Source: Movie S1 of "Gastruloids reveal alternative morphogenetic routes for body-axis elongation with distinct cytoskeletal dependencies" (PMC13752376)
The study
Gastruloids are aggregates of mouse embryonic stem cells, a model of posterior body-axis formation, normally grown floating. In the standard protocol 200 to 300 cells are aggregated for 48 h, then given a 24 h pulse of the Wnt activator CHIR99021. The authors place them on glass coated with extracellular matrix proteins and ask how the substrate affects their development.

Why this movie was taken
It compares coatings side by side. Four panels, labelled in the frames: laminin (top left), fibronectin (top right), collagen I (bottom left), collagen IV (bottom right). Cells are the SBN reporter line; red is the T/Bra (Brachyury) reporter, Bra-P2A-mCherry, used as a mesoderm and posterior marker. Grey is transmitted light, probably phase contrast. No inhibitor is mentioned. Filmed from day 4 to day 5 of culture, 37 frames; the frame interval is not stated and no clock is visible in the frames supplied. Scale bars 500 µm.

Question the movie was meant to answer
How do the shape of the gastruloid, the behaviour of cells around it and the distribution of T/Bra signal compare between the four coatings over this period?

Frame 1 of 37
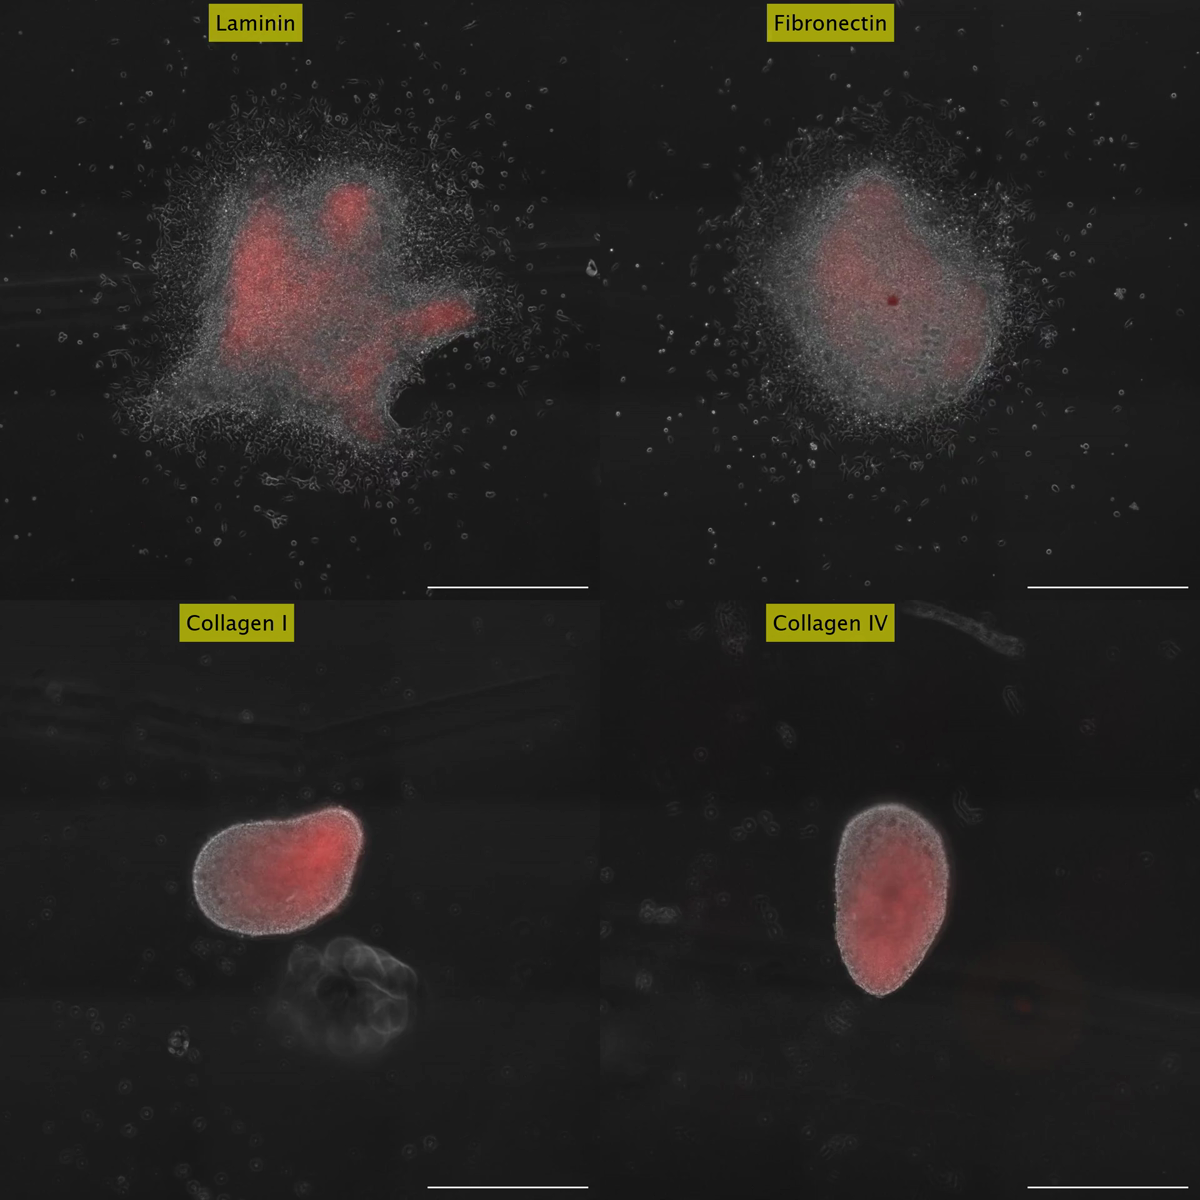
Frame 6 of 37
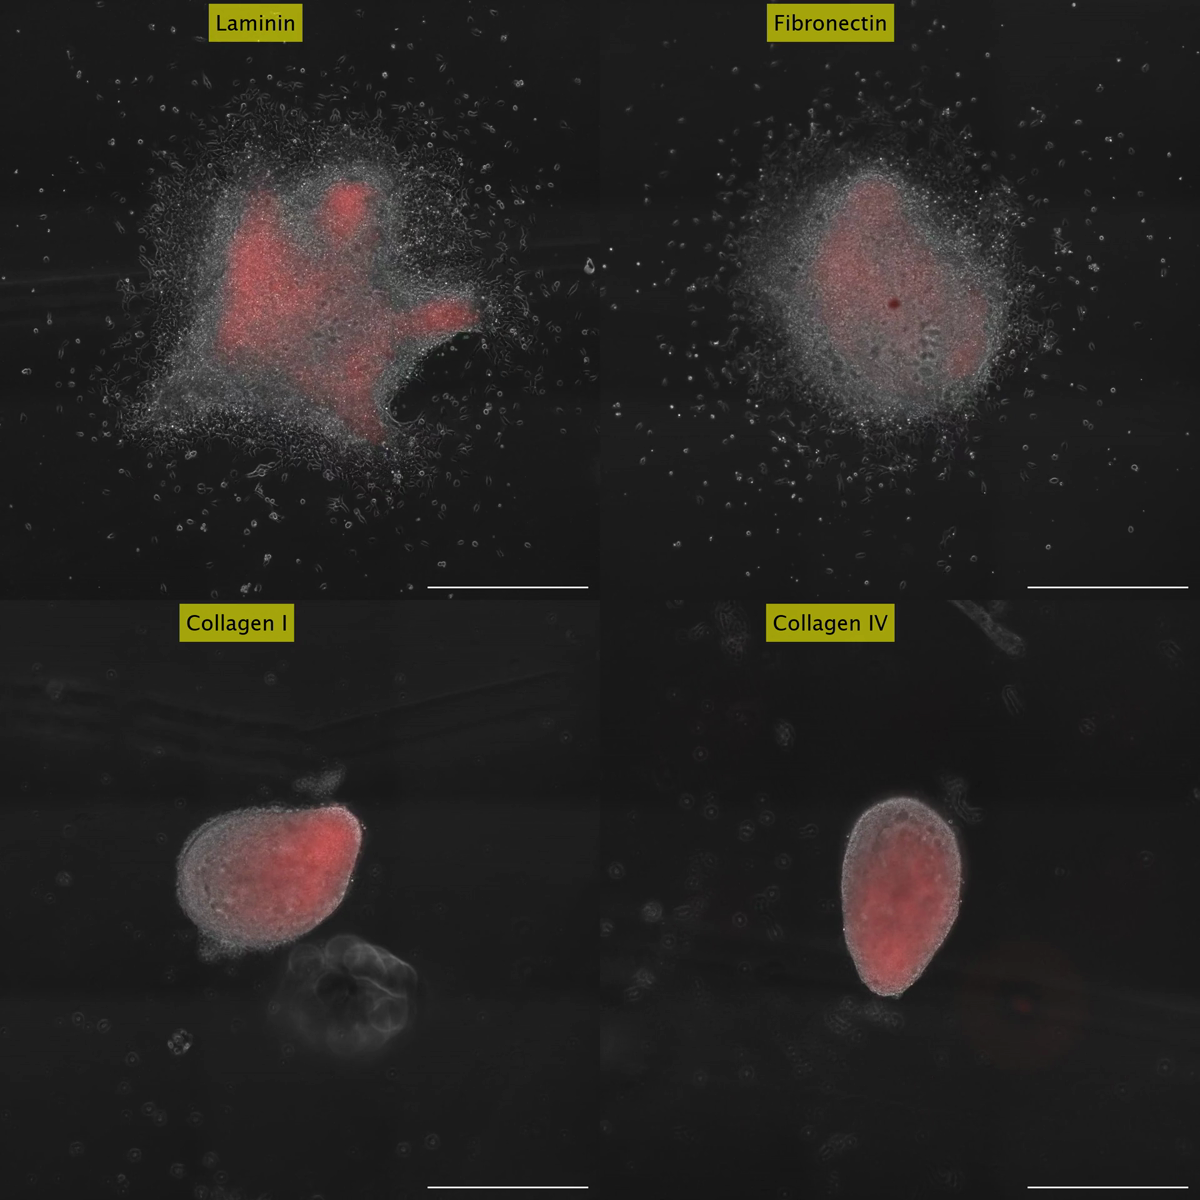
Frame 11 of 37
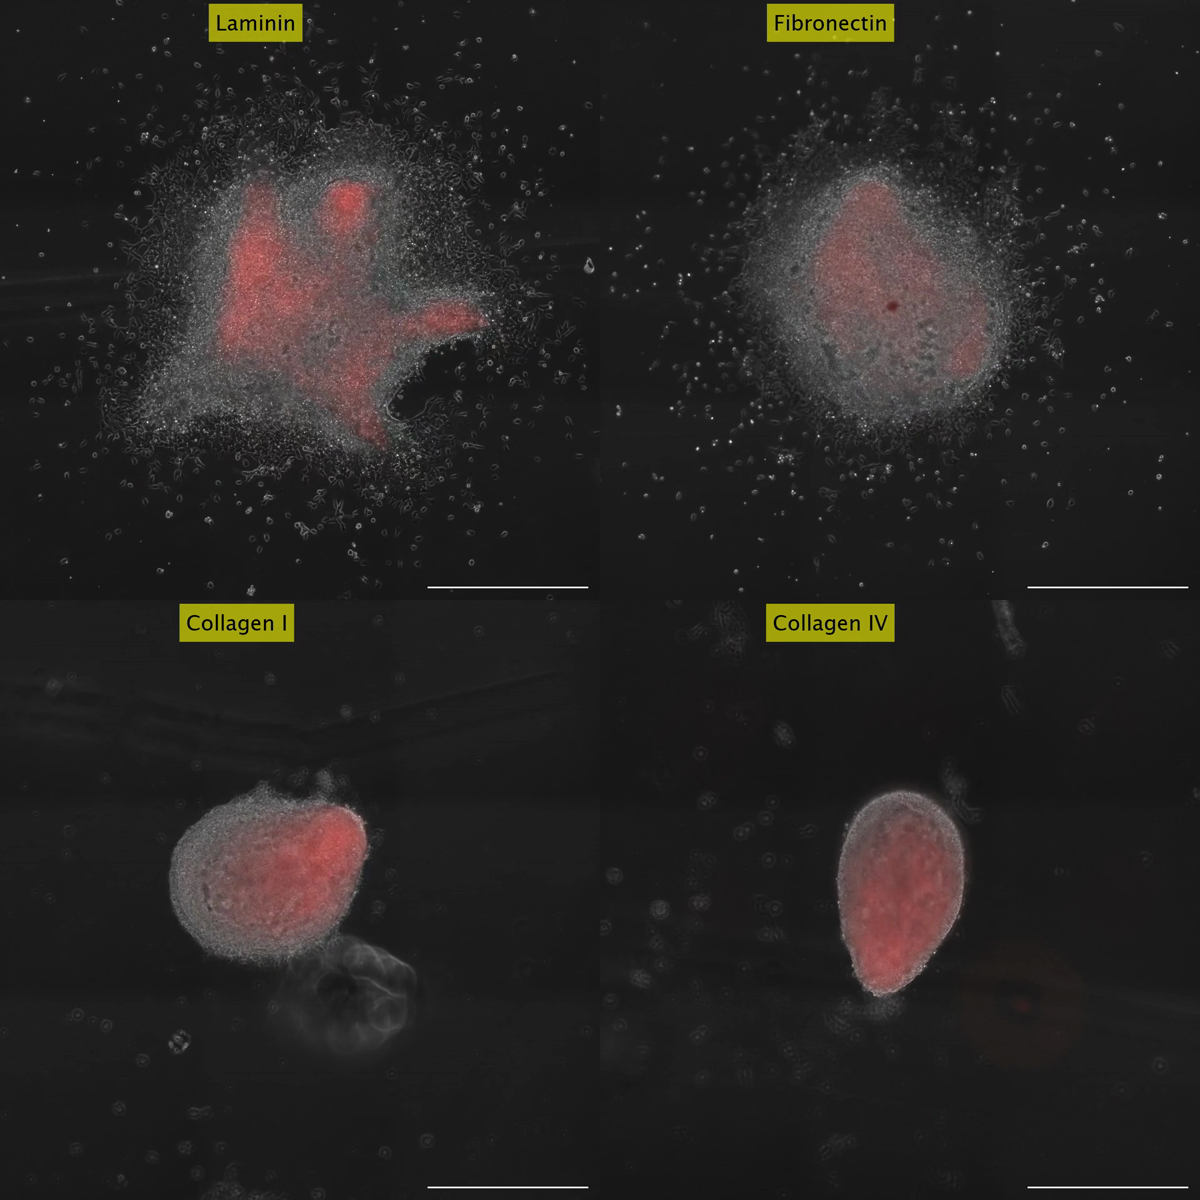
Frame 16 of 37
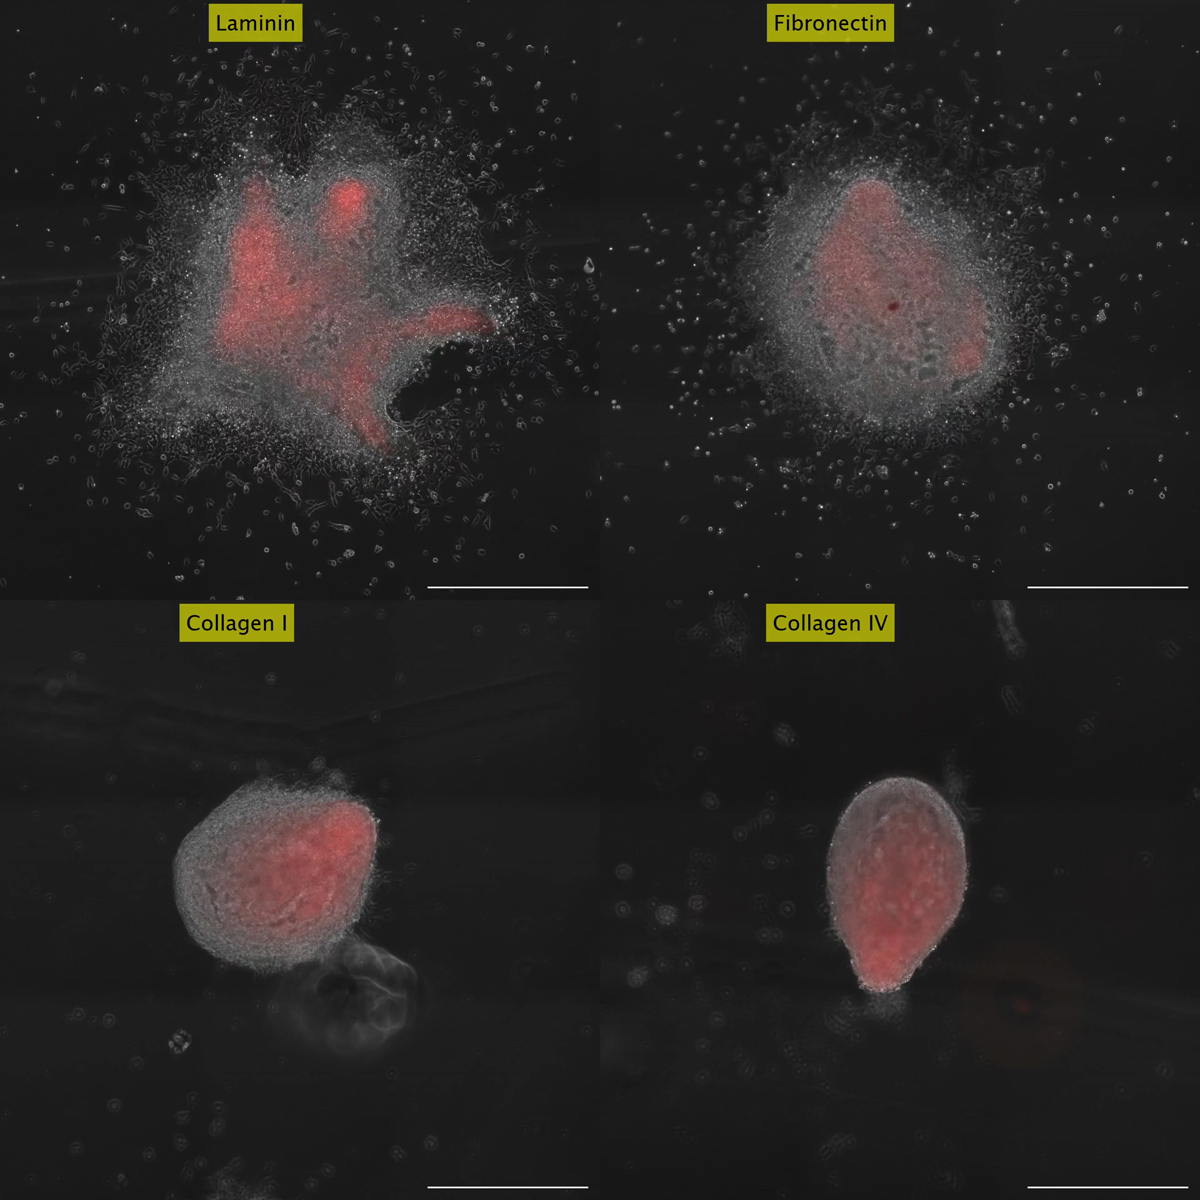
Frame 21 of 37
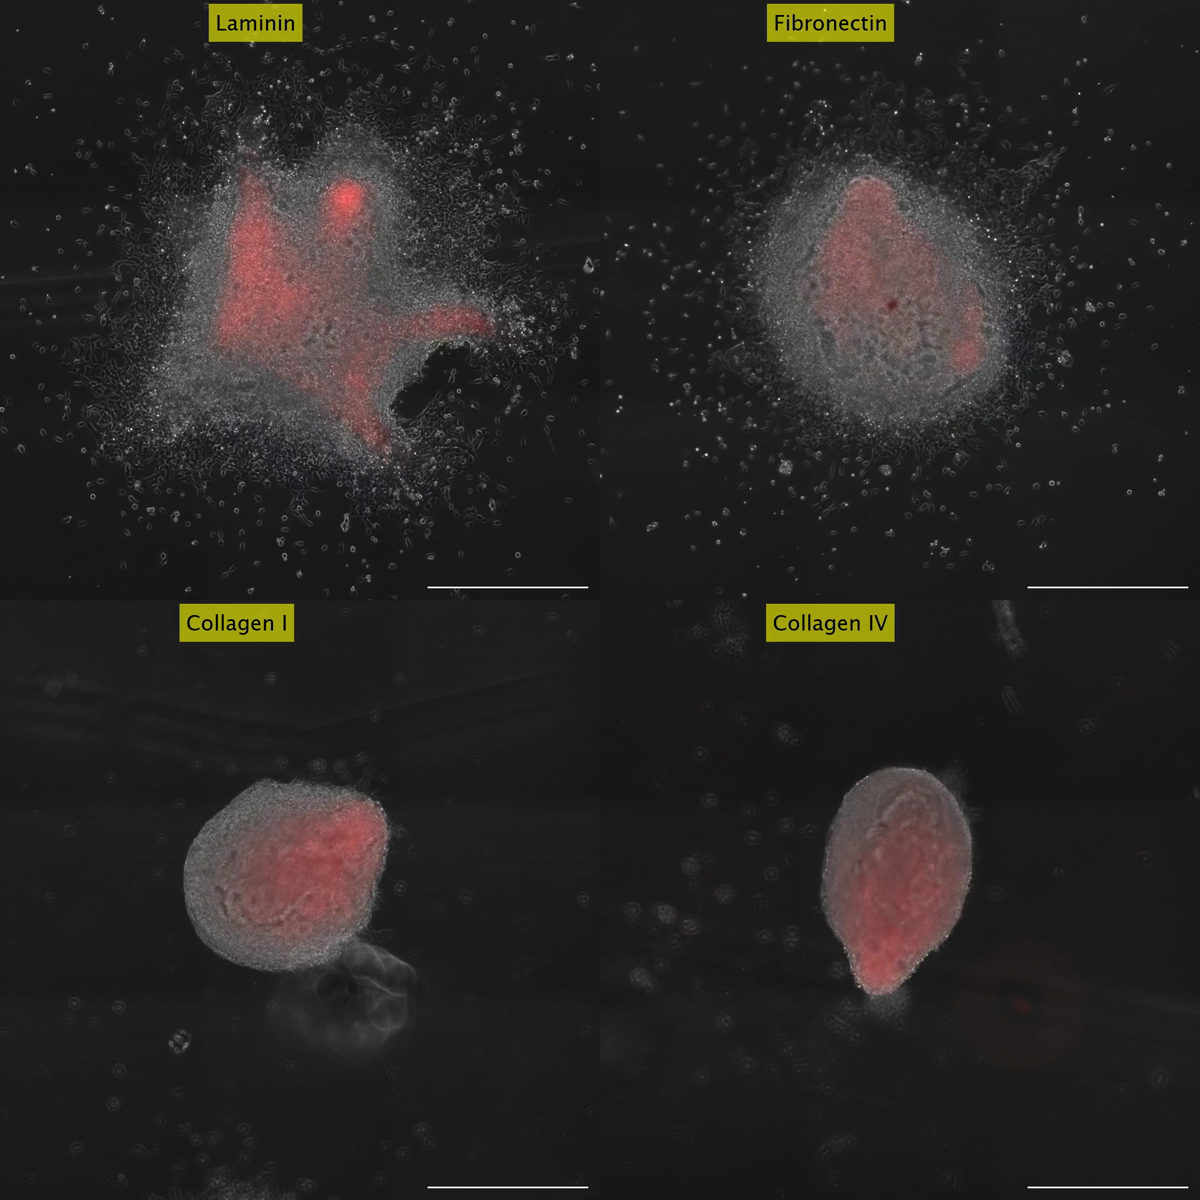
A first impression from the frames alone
T/Bra domains occupy most protruding corners of the laminin tissue, like several small posterior ends. Seen: the rod, lateral lobe and lower point lie at corners of a star-shaped tissue, and the compact patch lies near a fourth bulge. The remaining broad corner is T/Bra-poor and fans out as a sheet. The largest domain narrows while its front advances, and the lobe lengthens. Inference: adhesion may split one axis into several, with each T/Bra domain undergoing convergence or collective outward movement. Alternatively, T/Bra tissue may simply resist spreading and be left as ridges while T/Bra-poor tissue flows around it.

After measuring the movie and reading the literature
Laminin gastruloids form several Brachyury-rich tips: already reported
A mouse gastruloid stuck to laminin carries four Brachyury-rich patches near its edge, like several small tail ends; this is the main result of the paper itself, although in this one sample only one of the four patches clearly extends outward.

A gastruloid normally makes one tail end, marked by Brachyury (T/Bra). The first reader saw several such domains at the corners of a laminin-plated gastruloid and asked whether adhesion had split one axis into many.

What speaks against it comes first. T/Bra does not reliably follow the outline (p 0.04-0.76), and by the last frame only 3 of 7 outline peaks are T/Bra-rich. Only 1 of 4 domains clearly extends. Cell movement inside the domains could not be measured.

What is seen: four T/Bra domains in 1 of 1 laminin gastruloid at the start and end, against one or two on each other coating, also one gastruloid each. The outline is star-shaped, with a T/Bra-poor corner at the bottom left. The rod lengthens from 356 to 569 um, its upper part narrowing but not its base, and its front advances about 160 um. The lateral lobe fades while tissue moves ahead of it. The lower point and the compact patch hardly move, though the patch brightens. Rounded cells at the tips inflate the edge advance. The "ridges left behind" rival therefore fits two of four domains here.

Movie S4 repeats the multipolar pattern in two CK666-treated gastruloids: 7 of 9 tips are T/Bra-rich, and several T/Bra maxima move outward. Its untreated panel is contaminated in red, so no clean untreated repeat exists among the movies. Movie S2 shows several outgrowths without T/Bra.

The paper makes this its central claim. It reports several independently elongating streams on laminin, T/Bra, CYP26A1 and Wnt3A in all counted protrusions, outward flow without significant oriented intercalation, 3 to 7 T/Bra-positive protrusions per gastruloid in the normal protocol, a laminin dose series, loss of streams without posterior fates, and a cartoon of exactly this star. Trapping of T/Bra cells by adhesion is its hypothesis, not a test. CDX2 and SOX2 do not appear in a text search.

The nearest other paper opened, on mouse micropatterns, has Brachyury at the edge of confined laminin colonies and then further in.

So the several-axes reading is supported mainly by the paper's own data and is its result. Convergence is not supported. What remains is small: unequal behaviour of four domains in one gastruloid, partly expected because the paper plots T/Bra falling from day 4 to 5, and two T/Bra domains on one fibronectin gastruloid.

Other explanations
1. T/Bra-rich tissue is left as ridges while T/Bra-poor tissue spreads. For: patch and lower point (2 of 4) nearly static, all four T/Bra fronts fall behind the edge. Against: rod front advances about 160 um; along four hand-chosen T/Bra-rich rays the edge advances 150-316 um against 25-134 um on four T/Bra-poor rays (inflated by rounded cells); T/Bra maxima travel outward in S4 under CK666. About 10% in general, about 50% for the patch and lower point.
2. Convergent extension in each domain. For: upper rod narrows while lengthening (1 of 4 domains). Against: its base does not narrow; authors saw no significant oriented intercalation in streams. Narrowing may be loss of reporter at the flanks. About 10%.
3. Reporter change rather than movement. For: patch brightens in place, lobe fades; the paper plots mean T/Bra on laminin falling from day 4 to 5, so fading is expected. Against: does not explain rod lengthening simply. Likely contributes to those two domains (about 50%); not tested.
4. Thickness or brightness artefact. Against: a dense grey corner at 215 deg has no red. Wide-field intensity does depend on thickness, so brightness changes are not expression measurements. About 3% for the pattern.

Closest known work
PMC13752376 (source; opened): same experiment and conclusion. Left as new: only that the four domains of this one gastruloid behave unequally.
PMC5807051 (mouse micropatterns on laminin; opened, passages): Brachyury marks the colony edge at 24 h and lies more centrally at 48-72 h; the authors leave open movement or a wave of expression. Same: peripheral Brachyury on laminin. Differs: confined colonies, inward shift, no several outgrowing tips in the passages read.
PMC10866519 (free-floating gastruloids; opened, passages): elongation fitted by convergent extension from crawling plus differential adhesion; no coated substrate.
PMC5702072 (search abstract only): T/Bra at one end of gastruloids.

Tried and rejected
Block-matching flow on the phase texture: recovered a known shift (1.5, -2.0 px), but real frame-to-frame correlation was low (median 0.33 over the grid, sparse inside dense tissue), so it cannot separate movement from reporter change.
T/Bra against outline, circular-shift test: Movie S1 p 0.04-0.76; Movie S4 CK666 10 uM p 0.10 then 0.03, 50 uM p 0.04 then 0.13, contaminated control p 0.01 then 0.21. Weak and not consistent; neighbouring shifts are not independent and no correction was made for the number of tests.
T/Bra-poor protrusions exist in S4 too: 2 of 5 at 50 uM, 4 of 7 in the contaminated control.
Some T/Bra-positive arms are interrupted, so the S4 outline may miss detached pieces. Movies S3, S6, S7 not opened: no T/Bra reporter. The S4 legend says CK666 25 and 50 uM, the panel label says 10 and 50.

